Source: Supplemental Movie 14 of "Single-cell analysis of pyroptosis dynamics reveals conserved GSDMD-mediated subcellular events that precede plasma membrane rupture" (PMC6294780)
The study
The authors trigger pyroptosis, a lytic form of regulated cell death, in primary mouse bone marrow-derived macrophages through different inflammasomes, and film single cells by live spinning disk confocal microscopy.

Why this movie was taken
It is part of the cell volume experiments, here with FlaTox (protective antigen plus LFn-FlaA, which delivers flagellin into the cytosol and activates the NLRC4 inflammasome). Cells are C57BL/6J macrophages. Left: differential interference contrast. Right: fluorescence. Red is cholera toxin subunit B-Alexa 594, applied to label the plasma membrane (single plane). Green is Sytox Green in the medium, a DNA dye that enters only cells whose plasma membrane is permeable (maximum projection). Upper row is probably mock-treated and lower row FlaTox-treated, as in the paper's other two-row movies. The clock runs 00:00 to 01:30, read as h:min from the start of imaging, so about 1 min per frame; the related figure states 1.5 min. Scale bar 10 µm.

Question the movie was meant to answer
Does the size or shape of the cell change over time after FlaTox, compared with the mock-treated cell, and when relative to any dye entry?

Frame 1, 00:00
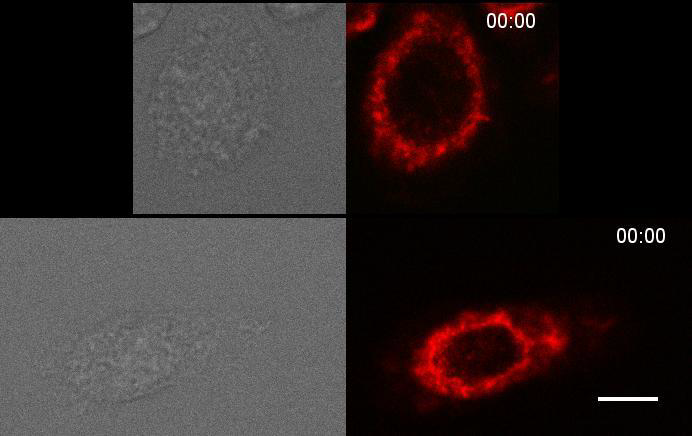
Both macrophages are alive and holding their plasma membranes closed, so this is the baseline for any volume change. Neither nucleus shows Sytox Green, meaning no dye-permeable lesion is detectable yet. Cholera toxin B, which binds the ganglioside GM1 on the outer leaflet, rings each cell around a largely unlabelled interior. The ring is broad and ragged, probably because the optical plane cuts sloping, ruffled membrane. The presumed mock cell is a rounded oval of roughly 20 by 26 µm; the presumed FlaTox cell is elongated, about 25 by 15 µm, with a tapering extension at one end, so each is best compared with its own start. One plane shows outline, not volume.

A healthy macrophage keeps its volume by pumping ions against the osmotic pull of its trapped macromolecules. From other work, protective antigen forms a channel that delivers LFn-FlaA from endosomes to the cytosol, where NAIP5/6 bind the flagellin and assemble NLRC4. Caspase-1 then cleaves gasdermin D, whose N-terminal fragments form plasma membrane pores. Ions and water could pass through these before the membrane ruptures. The experiment asks whether the cell swells, shrinks or rounds, and whether that precedes Sytox entry. None of these steps is visible yet.

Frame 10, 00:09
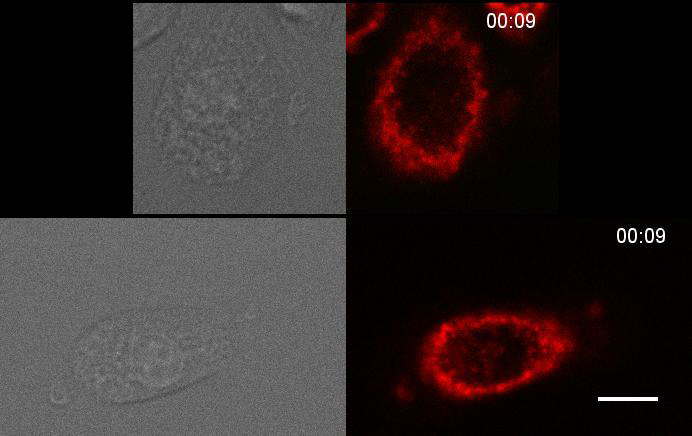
Both macrophages still behave like living, motile cells: their edges keep remodelling while the membrane stays closed to Sytox Green, so neither has a detectable dye-permeable lesion. The presumed FlaTox cell stays about 25 by 14 µm, and its outlined area in this plane is only about 10% larger than in the first minutes. Its shape does change: the folded membrane at the tapering end gives way to a smoother, more even cholera toxin B outline, and the unlabelled interior reaches further into that end. Cytoplasm has probably filled the taper as ruffles flattened, although a small focus change could contribute.

Small membrane protrusions appear beyond both poles by 00:08, and the one at the blunt end is rounded by 00:09. They could be ruffles of a thin lamella or small blebs, and the presumed mock cell also reshapes its edge, so they do not mark pyroptosis. Faint cholera toxin B spots inside the FlaTox cell are probably endocytosed label or overlying membrane. Any inflammasome signalling remains invisible here.

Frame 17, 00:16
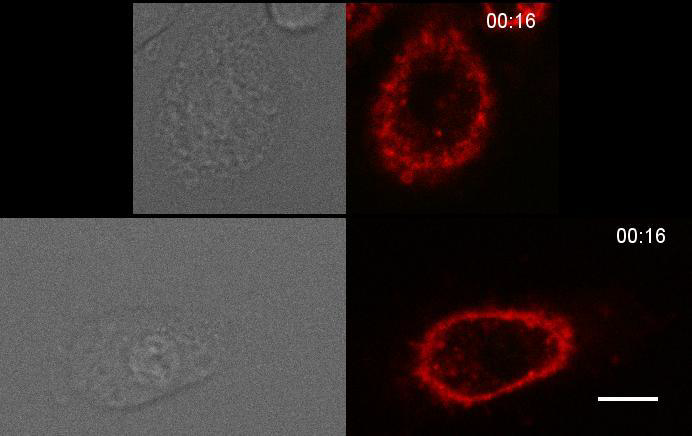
The presumed FlaTox macrophage is enlarging in this plane, and its barrier to Sytox Green is probably just beginning to fail. Its outline widens from about 25 by 14 µm to 27 by 16 µm, with a step around 00:10 and further gain after 00:14, roughly 20% more area than at 00:09. A trace of Sytox rises above background in its nucleus from about 00:13 to 00:15 and is still barely detectable at 00:16. The enlargement therefore starts a few minutes before the first trace of dye. Water following ions through lesions too few or too small to admit measurable dye would explain this, although a shift of the cell relative to the focal plane could also enlarge one section. The mock outline shows no such gain, and its nucleus excludes Sytox.

The cell is still active: its tapering end becomes blunter, while short spikes, perhaps actin-based filopodia or retraction fibres, form along its margin from 00:11 and thin out by 00:16. Cholera toxin B puncta sharpen beside the nucleus and also appear inside the mock cell, which favours ordinary endocytosis of GM1-bound label. The mock cell carries a small rounded protrusion at 00:16, so one such bulge is not evidence of pyroptosis.

The FlaTox nucleus gains DIC contrast by about 00:12 and keeps it, while the surrounding cytoplasm fades. An early nuclear change or dilution of the cytoplasm is possible, but focus could contribute.

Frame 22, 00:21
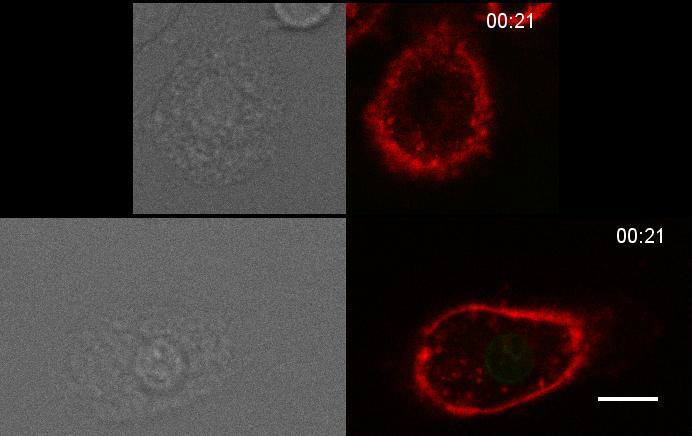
The presumed FlaTox cell's plasma membrane is now clearly permeable, and the cell spreads outward fastest over these same minutes. Sytox Green becomes visible in its nucleus around 00:17 to 00:18 and clear but still dim by 00:21, while the mock nucleus stays dark, which supports the assumed row identities. The slow rise, inside a still continuous cholera toxin B outline, fits dye trickling through small lesions, probably gasdermin D pores, rather than wholesale rupture. Dye entry alone cannot tell these apart.

The cell's outline grows from about 27 by 16 µm to 29 by 19 µm, roughly 30% more area in five minutes, and its ragged, spiky rim becomes thinner and smoother. Water probably follows ions inward, osmotically driven by retained macromolecules, and the swelling cell draws on its ruffles and folds. This accelerates the enlargement that began before dye was measurable. Flattening or a focus change could also enlarge one plane, so volume gain is not proven, but the mock outline barely changes. In another study of flagellar-component-stimulated macrophages, movement stopped and swelling began once a Sytox dye entered, with none of the scored changes earlier (PMC5682879), so the earlier growth here needs independent support.

The FlaTox nucleus keeps its raised DIC contrast and looks rounder, making a real nuclear change more likely than a passing focus shift.

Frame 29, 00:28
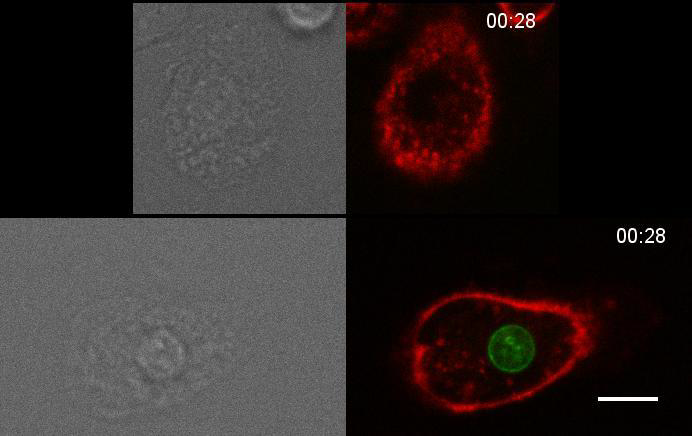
The FlaTox macrophage stays permeable and keeps taking up dye without visibly bursting: Sytox Green rises minute by minute in its nucleus while the cholera toxin B outline remains continuous. Such a gradual climb fits lasting, restricted entry, probably through gasdermin D pores, with DNA binding accumulating dye. The curve alone cannot count pores or exclude a small tear.

The dye now picks out a thin nuclear rim and a few internal foci, probably peripheral heterochromatin and the chromocentres typical of mouse nuclei. The DNA stays confined to a round nucleus about 8.2 µm wide, with no fragmentation. It measured nearer 8.7 µm when dye first outlined it, so it may be starting to shrink, though the earlier edge was dim.

Swelling slows sharply. The cell measures roughly 30 by 20 µm, under a tenth more area than at 00:21, and gains little after about 00:26. Its smooth, bowed margin fits membrane slack being used up, while the taper keeps its folded edge.

The mock cell excludes Sytox and keeps reshaping, narrowing slightly, with patchy label that probably reflects ruffles and endocytosis.

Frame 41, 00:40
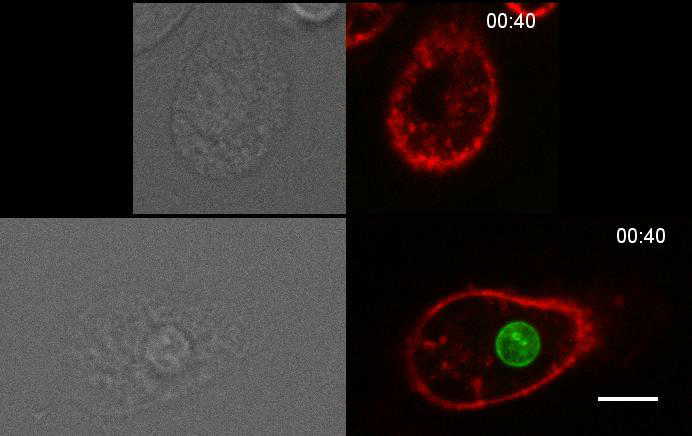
The FlaTox macrophage has largely stopped enlarging while its nucleus goes on gaining Sytox Green, so dye accumulation and footprint growth are now uncoupled. The cell measures about 32 by 20 µm, barely more than at 00:28. Its main shape change is local: the notch at the blunt end smooths into a rounded margin, probably as remaining slack is taken up. The cholera toxin B outline stays continuous, with no visible burst. Ion gradients may have largely run down, or escaping soluble protein may have lowered the osmotic drive; height changes would be missed in one plane.

Total nuclear dye rises by more than half and then levels off from about 00:38, so entry and binding are nearing a limit. The nucleus shifts about 0.6 µm toward the taper relative to the membrane label and narrows steadily from about 8.2 to 7.7 µm while staying round. Loss of soluble nuclear protein or chromatin compaction could cause this. A short membrane strand, already present at 00:28, persists inward from one flank, possibly a fold or tether.

The mock cell still excludes Sytox, drawing in its edge and carrying more internal puncta, consistent with continued motility and endocytosis. The FlaTox margin is much quieter, suggesting that active ruffling has failed.

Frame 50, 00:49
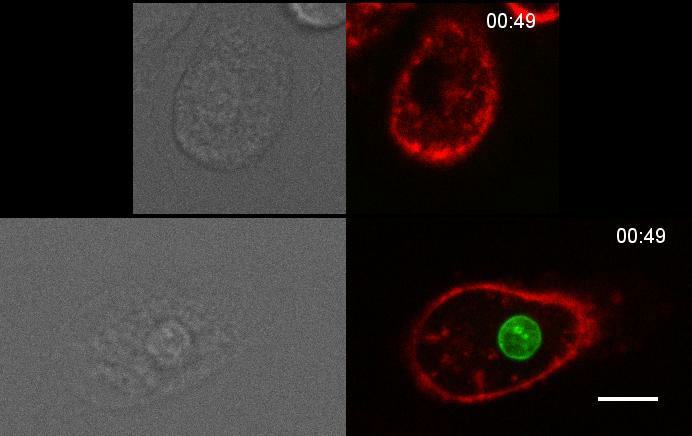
The FlaTox macrophage has settled into a permeabilised state whose outline barely changes: about 32 by 20 µm, neither swelling further nor collapsing, inside a cholera toxin B outline that stays continuous. This supports the plateau noted at 00:40. With open lesions, probably gasdermin D pores, small ions have likely equilibrated, leaving little osmotic drive, while adhesion and residual cytoskeleton could hold the shape.

Total nuclear Sytox Green no longer rises over these nine minutes, so dye entry or DNA binding is probably at its limit. The nucleus keeps narrowing slightly, from about 7.7 to 7.5 µm, while staying round and unfragmented with its rim and foci preserved; its mean brightness creeps up because the same dye occupies a smaller nucleus.

The inward strand and larger internal cholera toxin B spots hold nearly the same positions, suggesting that membrane trafficking has largely stopped. The mock cell, by contrast, forms and loses a notch and small edge bulges within minutes, rearranges its puncta and still excludes Sytox, as expected of a cell with working actin and energy supply.

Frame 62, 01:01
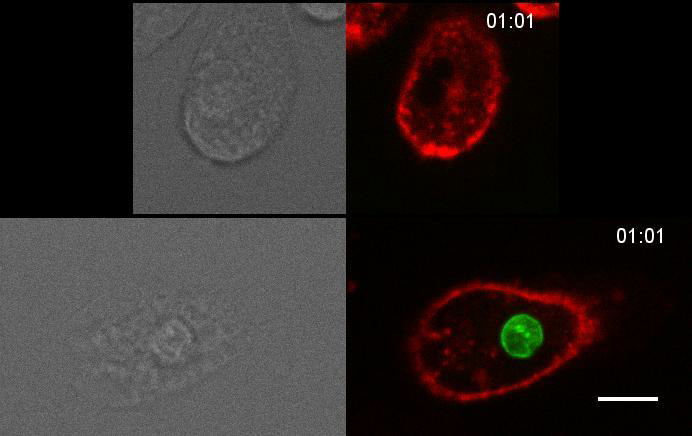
The FlaTox macrophage remains a permeabilised, nearly static shell. It measures about 31 by 19–20 µm inside a continuous cholera toxin B outline, a few per cent less area than at 00:49, with neither renewed swelling nor collapse more than 40 minutes after dye entry became visible. Persistent lesions, probably gasdermin D pores, would prevent it from rebuilding the ion gradients needed to regulate volume, while adhesion and residual cytoskeleton probably preserve its footprint. Loss of height or of soluble contents could go unseen in this plane.

Total nuclear Sytox Green stays level, supporting near-saturation of dye entry or binding. The nucleus narrows further, to about 7.3 µm, and from about 00:55 a shallow indentation forms on the side facing one flank and is clear by 01:01, so the nucleus is losing its round shape as it shrinks. The DNA remains confined. The inward membrane strand fades to a diffuse spot; it may have retracted or left the plane.

The mock macrophage keeps reshaping its margin, rearranging its puncta and excluding Sytox, consistent with active actin and membrane trafficking.

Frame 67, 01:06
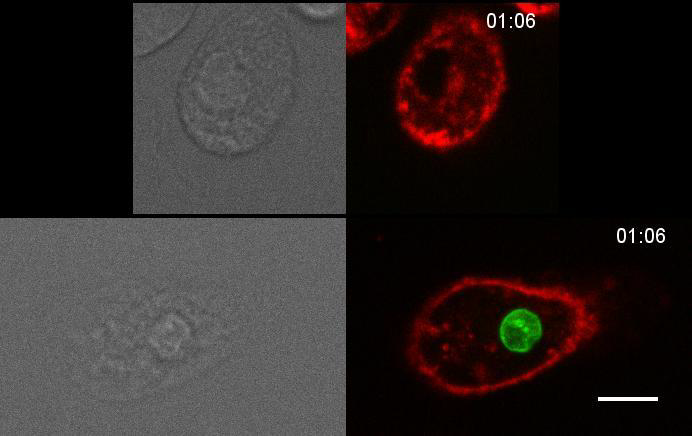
The FlaTox macrophage stays a permeabilised shell with no further volume response in this plane. Its footprint remains about 31 by 19–20 µm and its nucleus just over 7 µm wide with the same indentation, both unchanged within error. Nucleus, margin and internal cholera toxin B spots shift together by just under 1 µm, so this is whole-cell or stage drift and not directed movement. Sytox Green is steady over the same foci and rim, which argues against ongoing chromatin breakdown or loss of nuclear integrity. A faint rounded label just outside the flank near the taper may be a thin, out-of-focus bleb, but it is too weak to count as late ballooning.

The mock macrophage still excludes dye and changes shape modestly. Its heavily labelled pole moves inward by about 1.5 µm, but the cell's interior moves about 1 µm the same way, much of it probably the shared drift, so true retraction is nearer half a micrometre. The cell becomes slightly wider and rounder while the dense cap there loosens into patches and puncta. Actin-driven redistribution of ruffles probably explains this, with endocytosis contributing.

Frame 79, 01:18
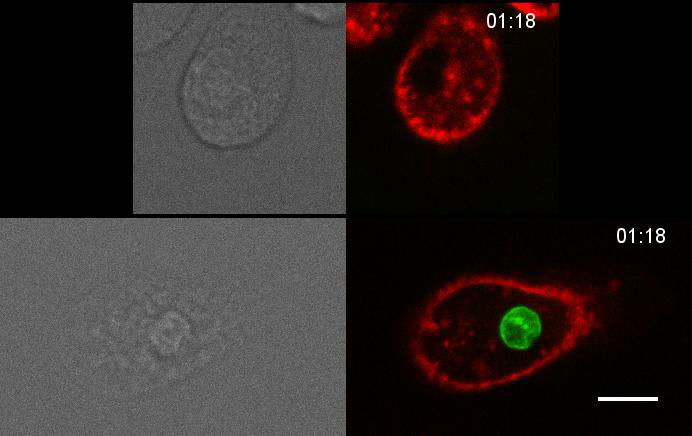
The mock macrophage keeps trafficking its membrane while the FlaTox macrophage remains nearly inert, so the contrast is now mainly one of activity. In the mock cell, the dense cholera toxin B cap breaks up into separate puncta along a smoother margin, and by 01:16 to 01:18 larger puncta sit deeper, around the patch beside the nucleus. This fits endocytosis of GM1-bound label followed by inward transport; in other cells, the toxin subunit travels through endosomes to the Golgi. Individual puncta cannot be followed here, and a small focus change could contribute. The capped pole moves inward by roughly another 1 µm, mostly because the whole cell shifts that way, and Sytox Green is still excluded.

The FlaTox cell now measures about 30 by 19 µm, about 5% less area than at 01:06 and roughly a tenth below its size at 00:40, so its outline is slowly drawing in. Loss of soluble contents could allow this, although slow focus drift could also do it, since the mock outline shrinks too. Its nuclear Sytox is steady. The nucleus is about 7.1 µm wide, shrinking only very slowly, and keeps its marginal indentation. About an hour after dye entry, permeabilisation has not led to visible fragmentation or late ballooning in this plane.

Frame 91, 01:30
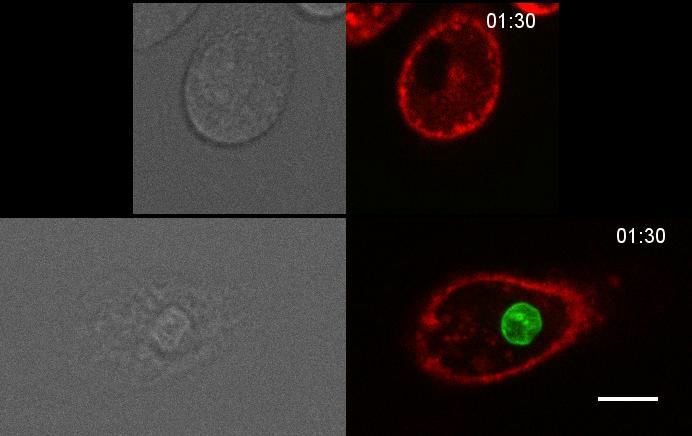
The FlaTox macrophage ends the movie as a permeable shell without visible rupture, about 30 by 19 µm. Its outlined area is about an eighth below the level at 00:40, so the plateau has given way to slow shrinkage in this plane. Loss of soluble protein would remove osmotic support and fits this; in other pyroptotic macrophages, soluble proteins of all sizes escape while organelles stay inside the corpse (PMC10611922). Slow focus drift could also contribute, because the mock outline shrinks over the same period. A continuous cholera toxin B outline cannot exclude lesions below optical resolution.

The nucleus is about 7 µm wide with nearly steady Sytox Green. Its indentation persists to about 01:28 and is shallower at 01:30, so it was a lasting local deformation. A short cholera toxin B-labelled infold persists at the blunt end, probably slack membrane.

The mock macrophage still excludes Sytox and keeps reorganising. Its large cytoplasmic puncta, prominent at 01:20, are sparse by 01:24, leaving a diffuse patch beside the nucleus and a thinner rim by 01:30. Endosomal cargo may have merged into a perinuclear compartment, perhaps the Golgi, but a focus shift or bleaching could contribute.

Overall, the FlaTox footprint began to grow a few minutes before dye was measurable, grew fastest as dye entered, then plateaued and slowly declined. One plane cannot convert that into volume, and one cell per condition cannot generalise it.

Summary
A living macrophage keeps its volume by pumping ions against the osmotic pull of trapped macromolecules. From other work, cytosolic flagellin activates NAIP/NLRC4 and caspase-1, and cleaved gasdermin D then forms membrane pores; none of these molecules is imaged here.

For the first minutes both cells remodelled their edges and excluded Sytox Green. The FlaTox outline then began to enlarge, about 25% in area by 00:10–00:12. A trace of dye emerged in its nucleus at about 00:13–00:15, became visible by 00:17–00:18 and was clear by 00:21. The footprint grew fastest over these minutes, from about 27 by 16 µm at 00:16 to 29 by 19 µm at 00:21, and reached 32 by 20 µm at 00:40, while its ragged rim became a thin, smooth outline. Osmotic water entry drawing on membrane folds probably explains this. Total nuclear dye rose until roughly 00:40, then plateaued. The cell stayed nearly static and slowly drew in, ending at about 30 by 19 µm without visible bursting. The mock cell excluded dye, kept reshaping and redistributing label, and became smaller and rounder in outline.

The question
The movie answers partly. The FlaTox cell's size and shape do change: the area in this plane goes from about 230 µm² at the start to 320 at 00:16, 425 at 00:21 and 465 at 00:40, then falls to about 405 by 01:30. The mock outline shows no upward trend up to 00:21 (about 340–370 µm²) and shrinks later, to about 290, so the enlargement is not shared by both cells. The late decline is shared, so focus drift may contribute to it.

Growth begins a few minutes before measurable dye, then accelerates as dye enters. Sytox may miss the earliest or smallest lesions, so ion flux could have started first. A companion movie supports the order: a cell whose nucleus later fills with dye enlarges its outline by about a quarter over some 20 minutes before Sytox appears, jumps in size as dye enters, then shrinks slightly. Another study of flagellar-component-stimulated macrophages found swelling only after a Sytox dye entered (PMC5682879), scored by eye as membrane extrusions. One plane cannot give volume, focus may vary, and there is one cell per condition.

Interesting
1. The FlaTox nucleus shrinks steadily from about 8.7 µm (00:21) to 7.0 µm (01:30) while the cell outline stays enlarged, and it gains an indentation from about 00:55. Total dye is level after 00:40 while mean brightness rises about 15%, as expected if the same DNA occupies less space. Chromatin compaction or loss of soluble nuclear protein could explain it. Test: 3D imaging with labelled histone and a soluble nuclear protein. Fairly sure of the shrinkage, unsure of the cause.

2. Sytox rises over roughly 25 minutes inside a continuous outline, suggesting restricted, lasting entry without gross rupture. I am sure of the slow rise, less so of the cause. In other macrophages, pyroptotic cells lacking NINJ1 stay ballooned (PMC9754625). Test: dyes and dextrans of graded size, in gasdermin D- and NINJ1-deficient cells.

3. Cholera toxin B puncta hold their positions in the dying cell but reorganise in the mock, gathering beside the nucleus. Trafficking may stop with ATP loss. Moderately sure; focus could contribute. Test: track endosomes alongside ATP and actin reporters, with a Golgi marker in the mock.

